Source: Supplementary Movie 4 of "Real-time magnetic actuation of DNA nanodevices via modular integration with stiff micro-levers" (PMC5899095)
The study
The authors build micron-long, stiff lever arms by joining DNA origami "nano-bricks" (bundles of 56 DNA helices) end to end, attach a magnetic bead, and test what external magnetic fields do to the levers and to devices joined to them. There are no cells; everything is in a buffer-filled flow channel.

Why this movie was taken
It tests the lever alone, before any device is added. One lever end is tethered to a coverslip (biotin-streptavidin); the other carries a superparamagnetic bead about 1 µm wide. Electromagnets apply an in-plane field in one of four orthogonal directions. Imaging is TIRF fluorescence, shown in green; levers carry fluorophore-labelled strands (the dye is not named for this movie). Two separate examples are shown side by side: on the left the directions are stepped through in sequence, on the right they are chosen at random. White arrows mark the orientation being requested; they are not a measurement. Scale bar 1 µm. No clock is printed; field strength and frame rate are not stated for this movie.

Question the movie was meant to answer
How do the bead and lever behave when the field is applied in different fixed directions?

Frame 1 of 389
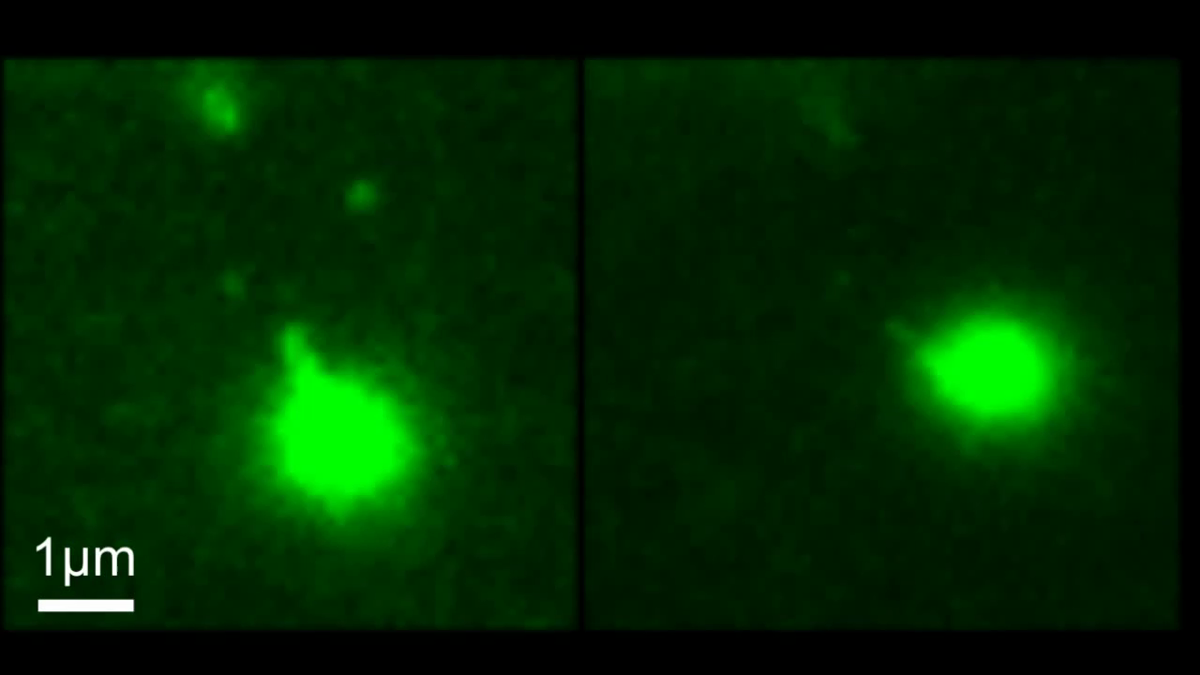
Each assembly is a magnetically driven arm built from DNA. Bundling 56 helices makes each nano-brick far stiffer than a single duplex, so the joined bricks should act as a rod that transmits torque instead of coiling. Biotin-streptavidin holds one end to the glass, probably as a pivot, and the other end carries the superparamagnetic bead. An in-plane field should turn the bead's preferred magnetic axis toward itself, and if the bead grips the lever firmly, the lever should swing around its anchor. The experiment asks whether each of four field directions sets a distinct, repeatable lever angle, first in sequence and then in random order. It also tests whether the bead is turned by torque or merely dragged by a field gradient.

At this moment no direction is marked, so I cannot tell whether a field is on. In both examples a short stretch of lever emerges from the bead and ends away from it, presumably at the tether; it is clearer in the sequential example and faint in the random one. An elongated patch of stuck material lies at nearly the same place relative to each tether, so the two examples may be one lever filmed twice. The saturated bead, perhaps coated with extra labelled levers, hides the rest of the arm and looks wider than its true micron. Dim spots nearby are probably stray bricks or levers on the glass. One frame cannot separate a held arm from one diffusing thermally.

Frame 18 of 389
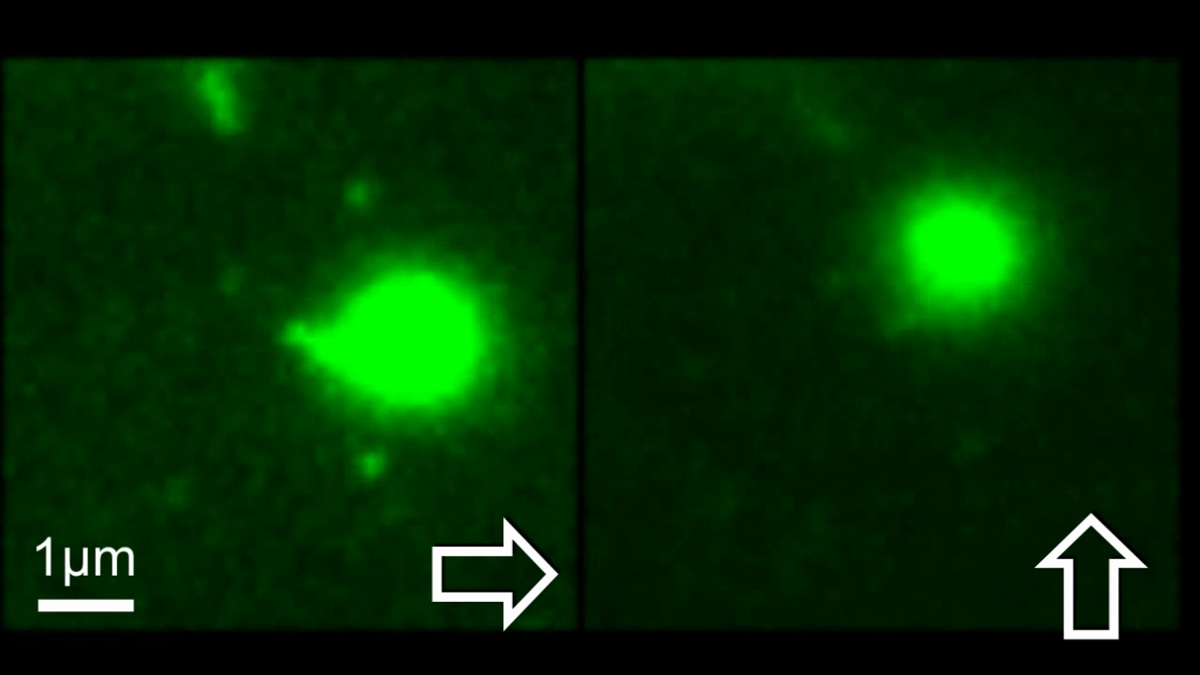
Both levers are now swinging about their anchored ends, which supports the earlier guess that the biotin-streptavidin tether acts as a pivot. In the sequential example the lever's free tip stays put while the bead travels roughly 60° around it, at a nearly constant distance of a little over 1 µm, as expected for a stiff rod rather than a slack tether. About a quarter of that turn came before the arrow appeared, probably thermal swivelling. After it, the lever turned progressively and settled along the requested direction, slowed presumably by viscous drag. The bead uncovered a stationary spot, probably material stuck to the glass.

The random-order lever jittered by 10–15° until its arrow appeared, then swept quickly toward it. It still lies well short of that direction, so it may still be turning, or its bead's magnetic axis may sit at an angle to the lever.

In both, the bead moved toward the arrow, so torque and gradient pulling remain unseparated.

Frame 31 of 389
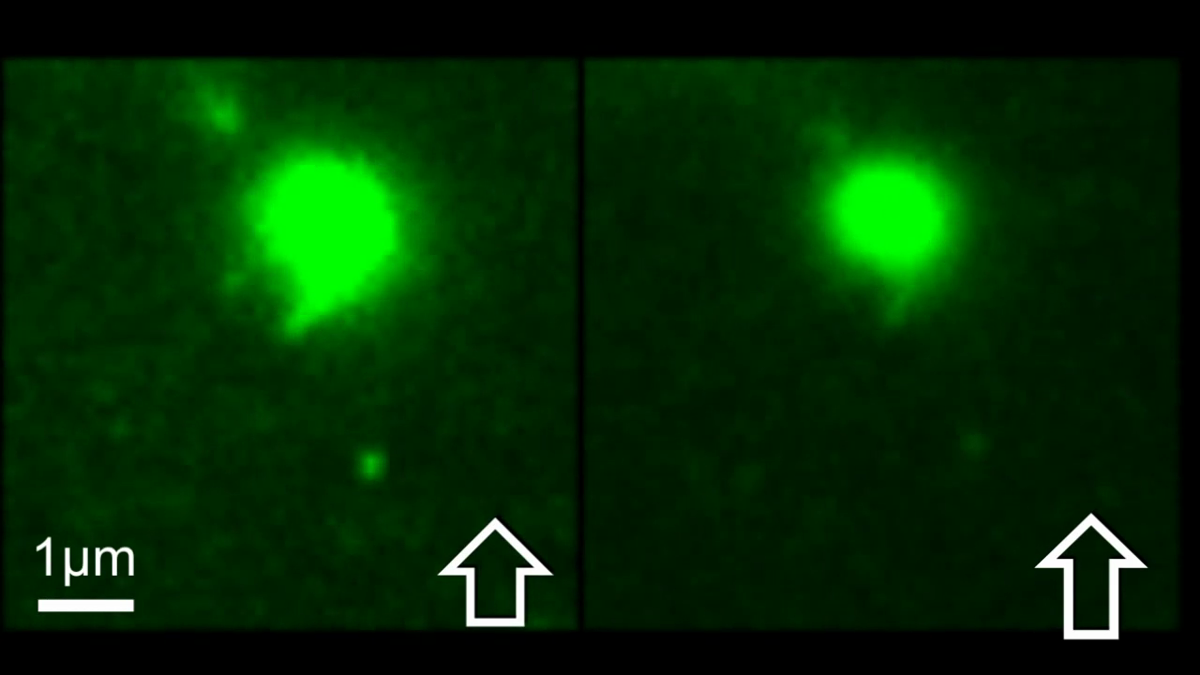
The field direction now sets the lever's angle in both assemblies. In the sequential example the lever held the first direction within a few degrees, then swung about 70° toward the new one while its tip stayed anchored and the bead kept about 1.2 µm from it. The turn took many frames and had not slowed, so this lever is probably still short of its endpoint. It began before the new arrow was drawn, so the early motion I earlier called thermal swivelling may instead mean that the arrows lag the field.

The random-order lever finished its sweep within a few frames and then held the requested direction, so its earlier shortfall was unfinished turning, not a fixed axis offset. Midway its bead dimmed and blurred, then recovered, probably because it rose briefly out of the thin TIRF layer; the tether therefore seems to allow some tilt as well as swivel.

Both beads again lie on the arrow side of their anchors, so torque and gradient pulling remain unseparated.

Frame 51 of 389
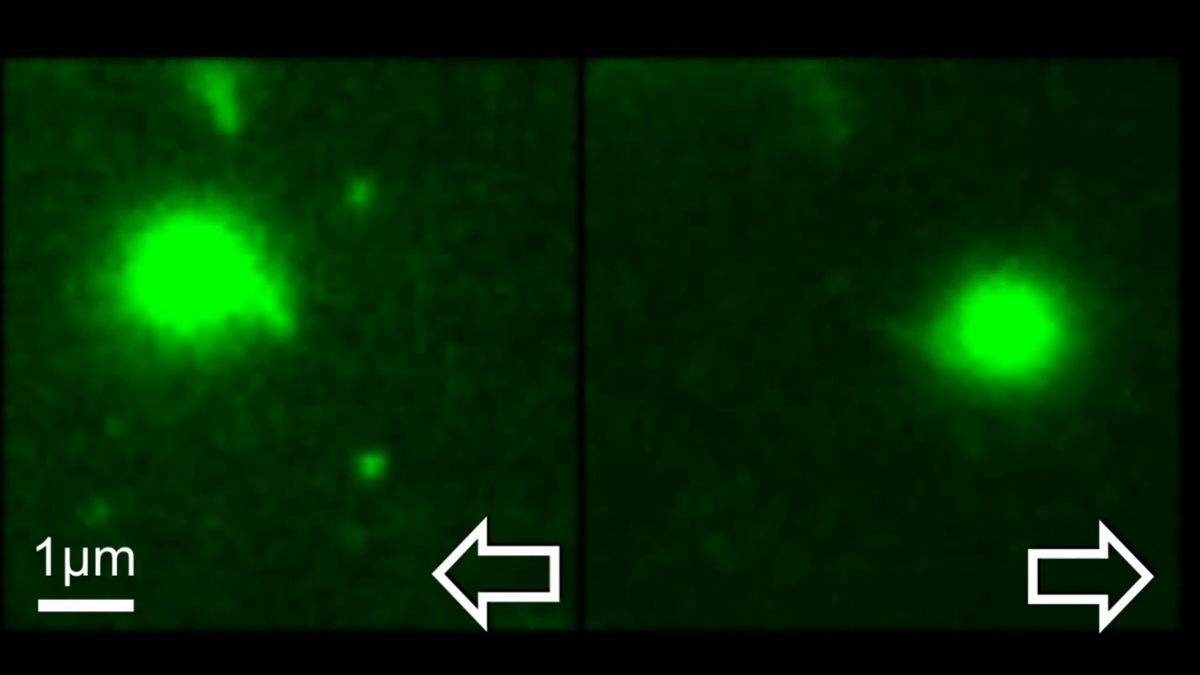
Each lever has now followed a new field direction around its fixed anchor. The sequential lever finished its previous turn within a frame, so that turn was indeed incomplete. It then held the second direction within about 10° for some ten frames, as a rod confined by a magnetic restoring force would. It next crept about 20° counterclockwise, sped up toward the following direction, and is still roughly 30° short. The random-order lever swung about 90° clockwise, mostly within seven frames, then held within several degrees.

Both levers set off as the old arrow vanished and before a new one was drawn, each toward the direction drawn next, strengthening the idea that arrows lag the field. Their anchor-to-bead distances stay near 1.2 µm, so neither arm visibly buckles. The two levers are not inherently different in speed: the sequential one covered its previous quarter turn about as fast as the random one covers this. Its slow departure this time may reflect a field that builds up gradually or brief surface sticking. Torque and gradient pulling remain unseparated.

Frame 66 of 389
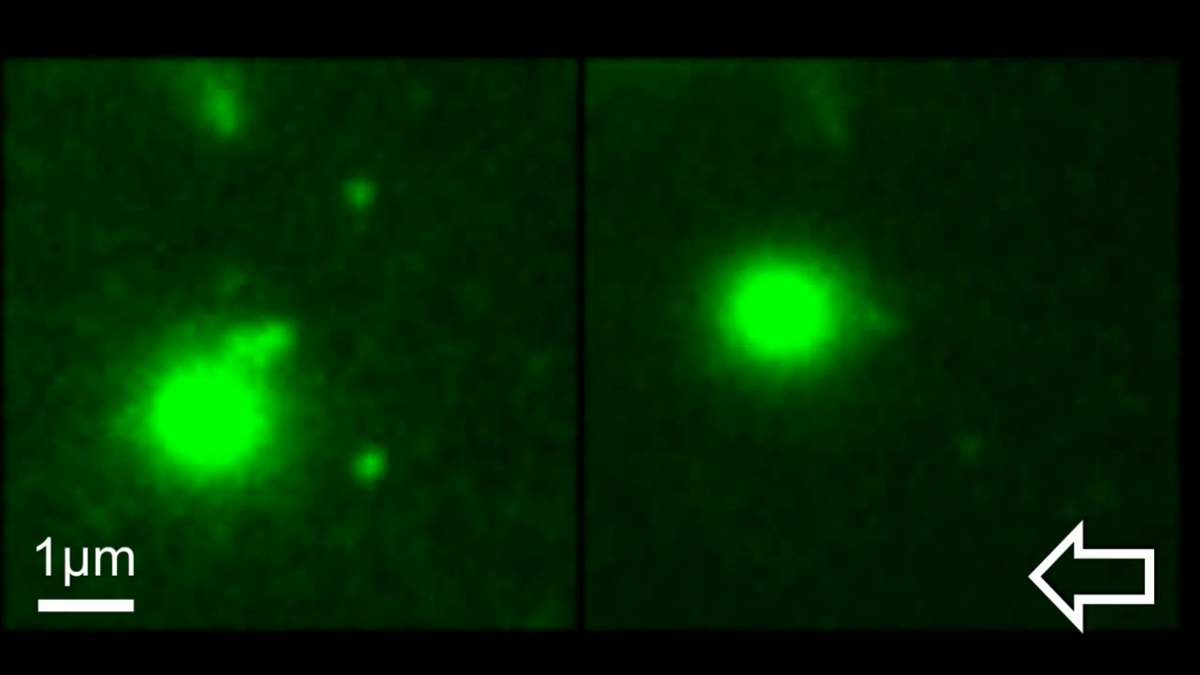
The field can reverse the random-order lever completely: it swung about 175° counterclockwise around its fixed tip and now points along the opposite direction. A superparamagnetic bead with only a preferred axis should be indifferent to a reversed field. The flip therefore suggests some lasting moment, a field passing through an intermediate direction, or gradient pulling toward the active magnet. Other commercial superparamagnetic beads do carry a weak body-fixed moment, and pairs of them turn by about 180° when a weak field is reversed [PMC13626079]. The swing slowed just past halfway, then resumed, which could reflect an intermediate field or brief surface sticking.

The sequential lever completed its remaining 30°, stayed within about 12° of the requested direction, then turned another 33° within three frames. That departure, again with no arrow shown, continues counterclockwise.

Both beads stay roughly 1.1–1.2 µm from their anchors. Yet during fast turns the exposed lever lies to one side of the line to the bead's centre, hinting at off-centre attachment or some give where bead and lever join, though the bead's glare limits this reading.

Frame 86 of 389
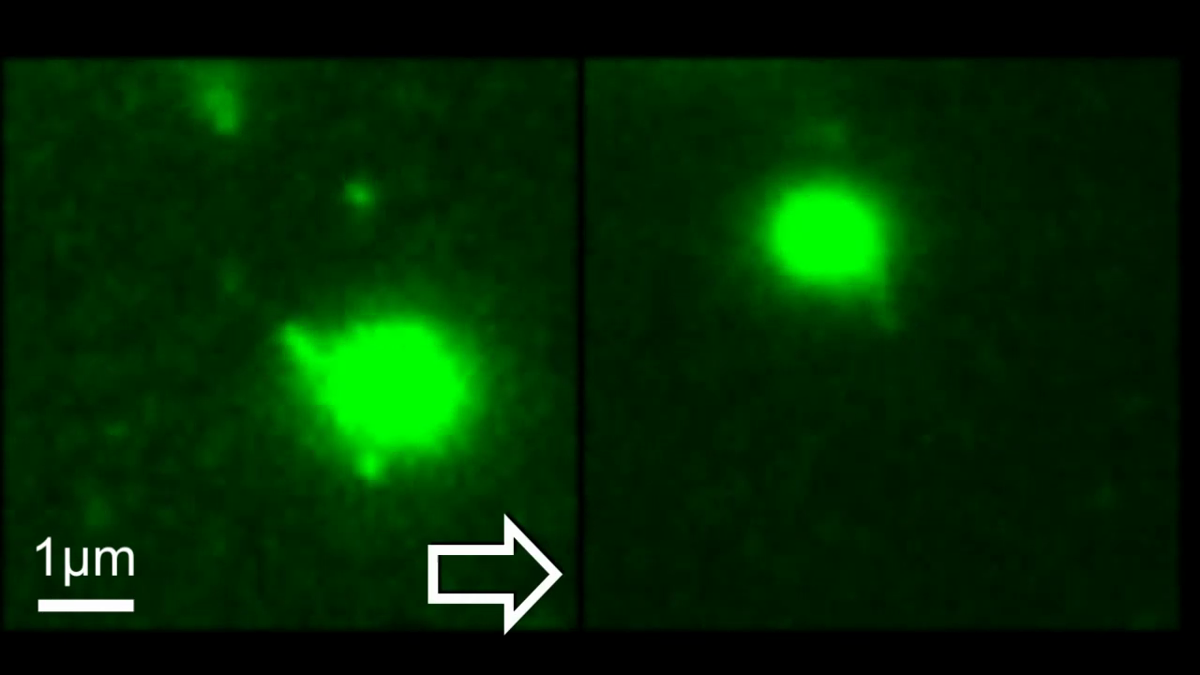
The sequential lever has passed through the fourth field direction and is already heading back to its first, while the random-order lever has just been released from its reversed hold. The sequential lever turned about 110° counterclockwise around its fixed tip. Early on, its bead dimmed sharply and its projected arm shortened to about 0.9–1 µm, then both recovered. That fits the bead rising out of the thin TIRF layer on a tilting lever, as suspected for the other example. Its bead centre then held 10–20° beyond the request before swinging about 40° within three frames; it remains roughly 25° short.

During that hold the exposed lever lay closer to the arrow than the bead centre did. The mismatch is therefore not limited to fast turns, favouring off-centre attachment over flexing. A lateral offset hints at torque, but does not exclude gradient pulling.

The random-order lever held its reversed direction within several degrees, then swung nearly 60° clockwise before any new arrow appeared.

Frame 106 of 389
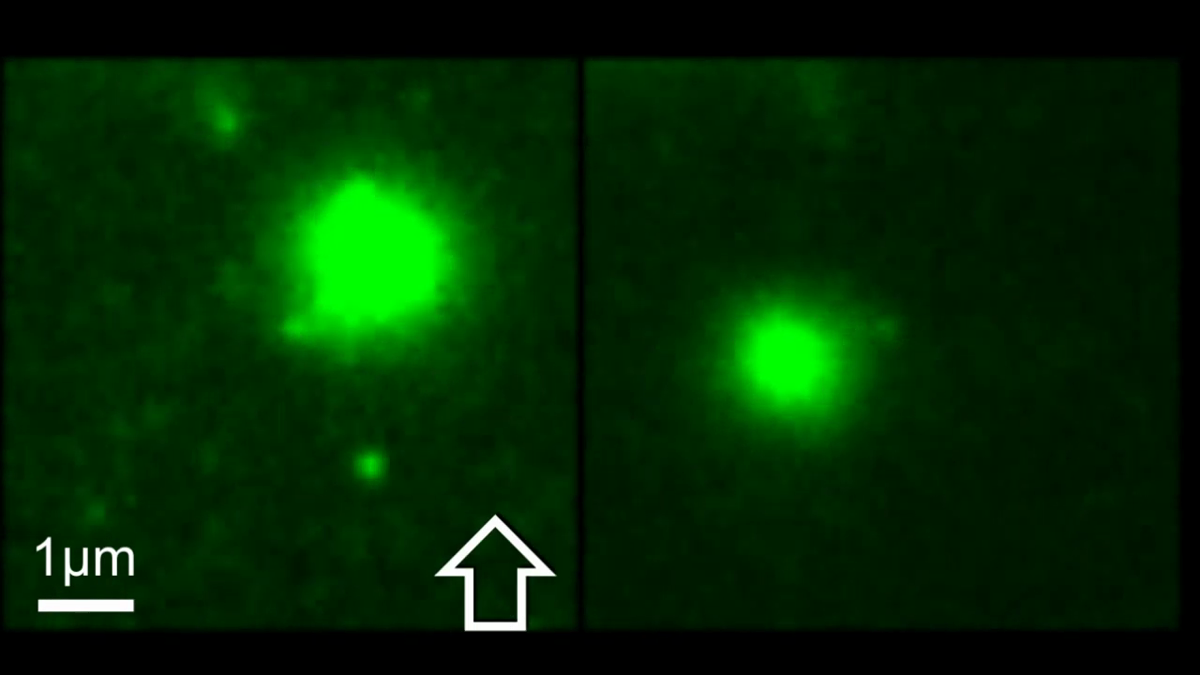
Both levers reach their requested directions and are then driven off toward new ones. The sequential lever closes its remaining 25° within three frames and stays within about 12° of the request. This is the direction it started from, so it has completed one full cycle. It then turns about 40° counterclockwise toward the second direction, roughly 50° short, while its bead keeps about 1.15–1.2 µm from the fixed tip.

During that hold and as the next turn begins, the exposed lever and bead centre lie within about 10° of one line. This weakens my earlier case for a fixed off-centre attachment and favours some give, probably at the bead-lever joint.

The random-order lever comes within several degrees of its request, then leaves counterclockwise as the arrow vanishes, sweeping about 85° in seven frames. It has passed its former reversed direction by roughly 15°, with no arrow yet to name its target. Its bead dims and the projected arm shortens slightly, again consistent with tilting out of the TIRF layer.

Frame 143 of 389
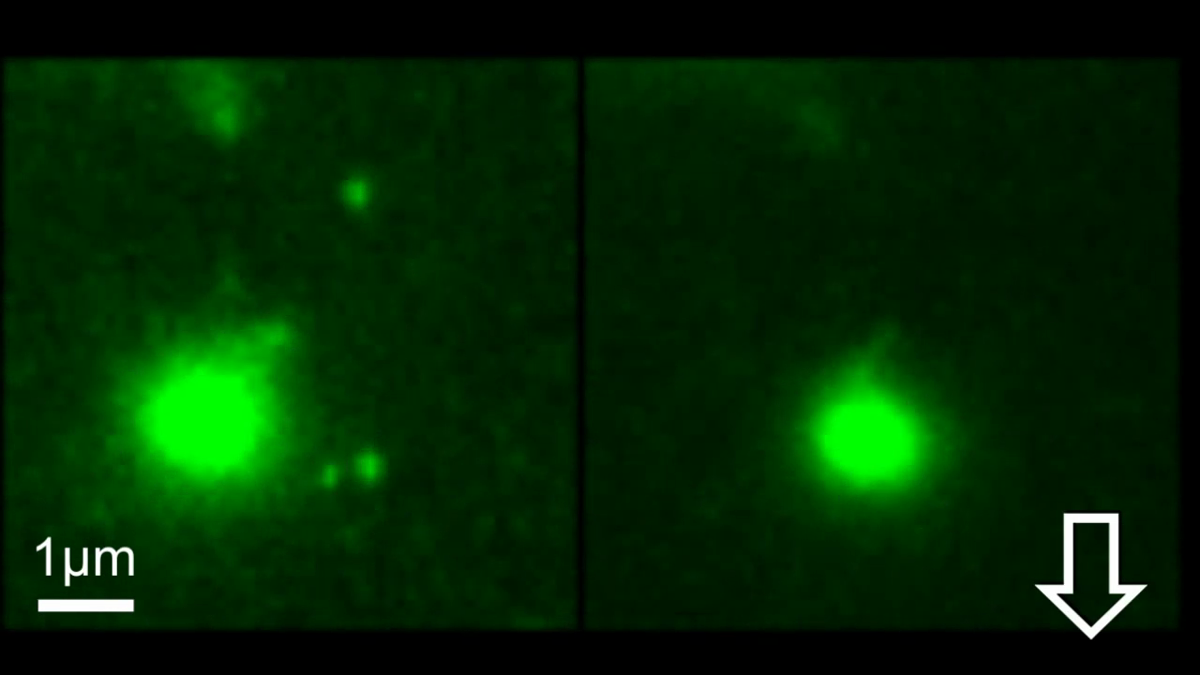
The random-order lever completes a second full reversal: its unnamed target is the direction exactly opposite its last request, reached by about 175° counterclockwise in all. It settles there within a few degrees, swings back about 80° clockwise, then returns counterclockwise, still roughly 10° short. It swept through the quarter direction without resting. Turning both ways around a fixed tip suggests a swivel with no strong directional bias in quarter turns. Between the last two swings it rests about 12° short of the request, perhaps from surface friction or an imperfectly aligned field.

Early in the reversed hold its bead is dim and nearer the tip (about 1.05 µm), then bright and farther (1.2 µm), strengthening the tilt explanation.

The sequential lever completes its return to the second direction, staying within about 15° of it, then holds the third, reached with a slight slowing at the end. It then leaves by nearly 50° toward the fourth with no arrow drawn, so its cycle is repeating. Both exposed levers lie roughly 20–25° clockwise of their bead centres during the latest turns. The random one stays on that side during its clockwise swing, where drag should reverse the lag, so off-centre attachment probably contributes. Torque and gradient pulling remain unseparated.

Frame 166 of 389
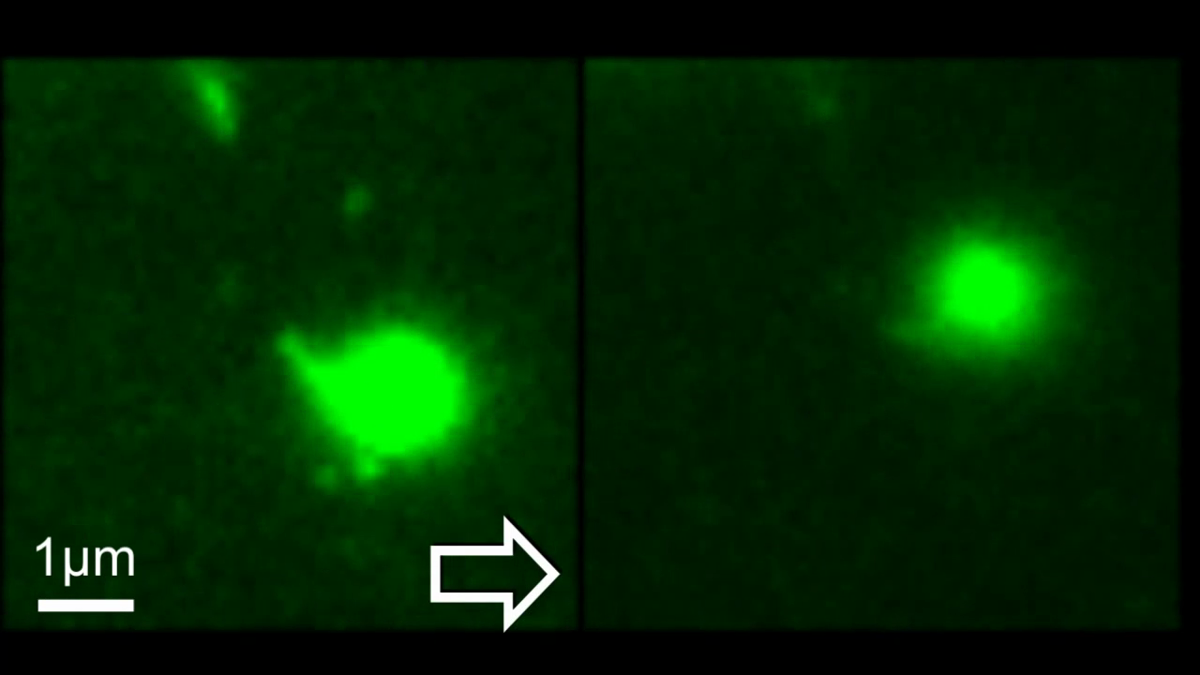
Each lever reaches a field direction, holds it, and is then driven on. The sequential lever closes the roughly 50° left in its swing and holds the fourth direction of its repeated cycle within about 10°. It then turns about 40° in the last four frames and is still 25–30° short of its new request.

The random-order lever closes its last 10°, wobbles to as much as 15° past its request, then sweeps roughly 90° counterclockwise in eight frames. No arrow yet names its target. It has already passed the next quarter direction by about 20–25°, so it is probably heading for a full reversal, though overshoot is possible.

The sequential bead dims moderately late in its hold, while its anchored tip and nearby stuck material stay visible. That favours the bead tilting out of the TIRF layer over general defocus. Both exposed levers lie about 15–25° clockwise of their bead centres, while held as well as while turning, which fits off-centre attachment better than a lag caused by motion.

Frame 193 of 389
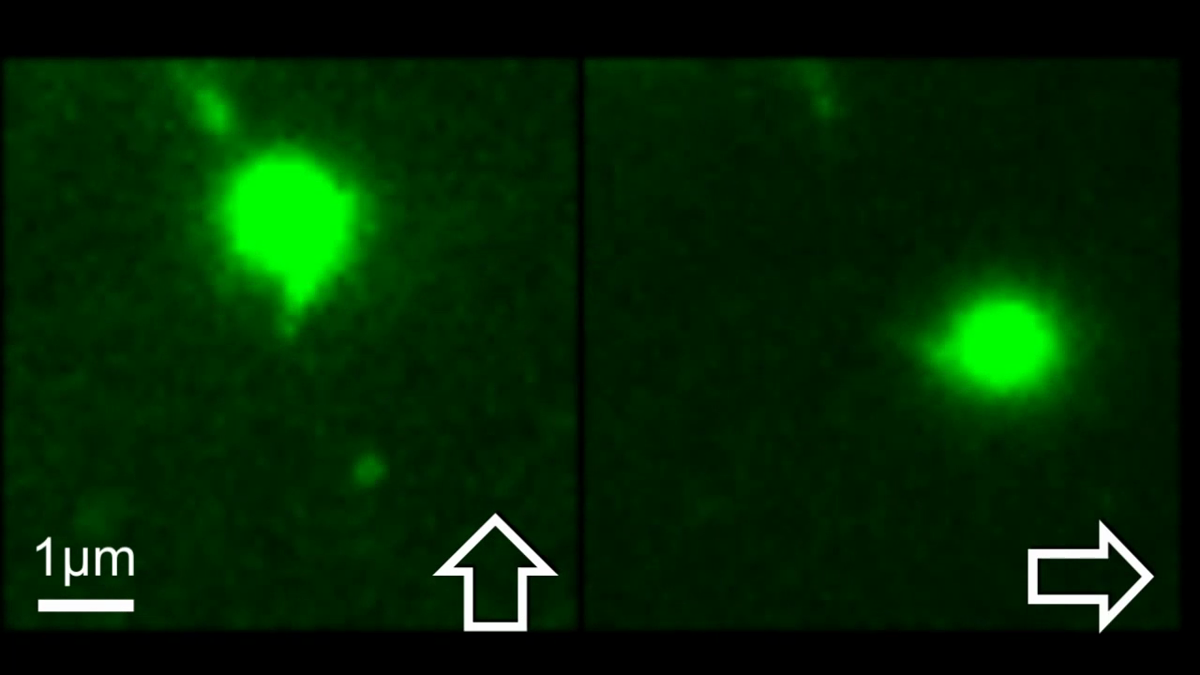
Both levers reach the directions they were swinging toward and are then driven to new ones. The sequential lever closes its 25–30° gap and holds its first direction within about 6°, completing a second full cycle. It then turns roughly 90° counterclockwise around its fixed tip to the second, with the bead still about 1.2 µm away.

The random-order lever does complete the reversal I expected, its third, reaching its arrow and holding mostly within about 10°. As the arrow vanishes it turns back about 90° clockwise, mostly in some ten frames, ending a few degrees past its next request, so the larger swing was not an overshoot.

Each exposed lever lies about 15–20° clockwise of its bead centre even during holds, and the random one stays on that side when turning clockwise, where drag should reverse the lag. This again favours off-centre attachment, perhaps with some give. Torque and gradient pulling remain unseparated.

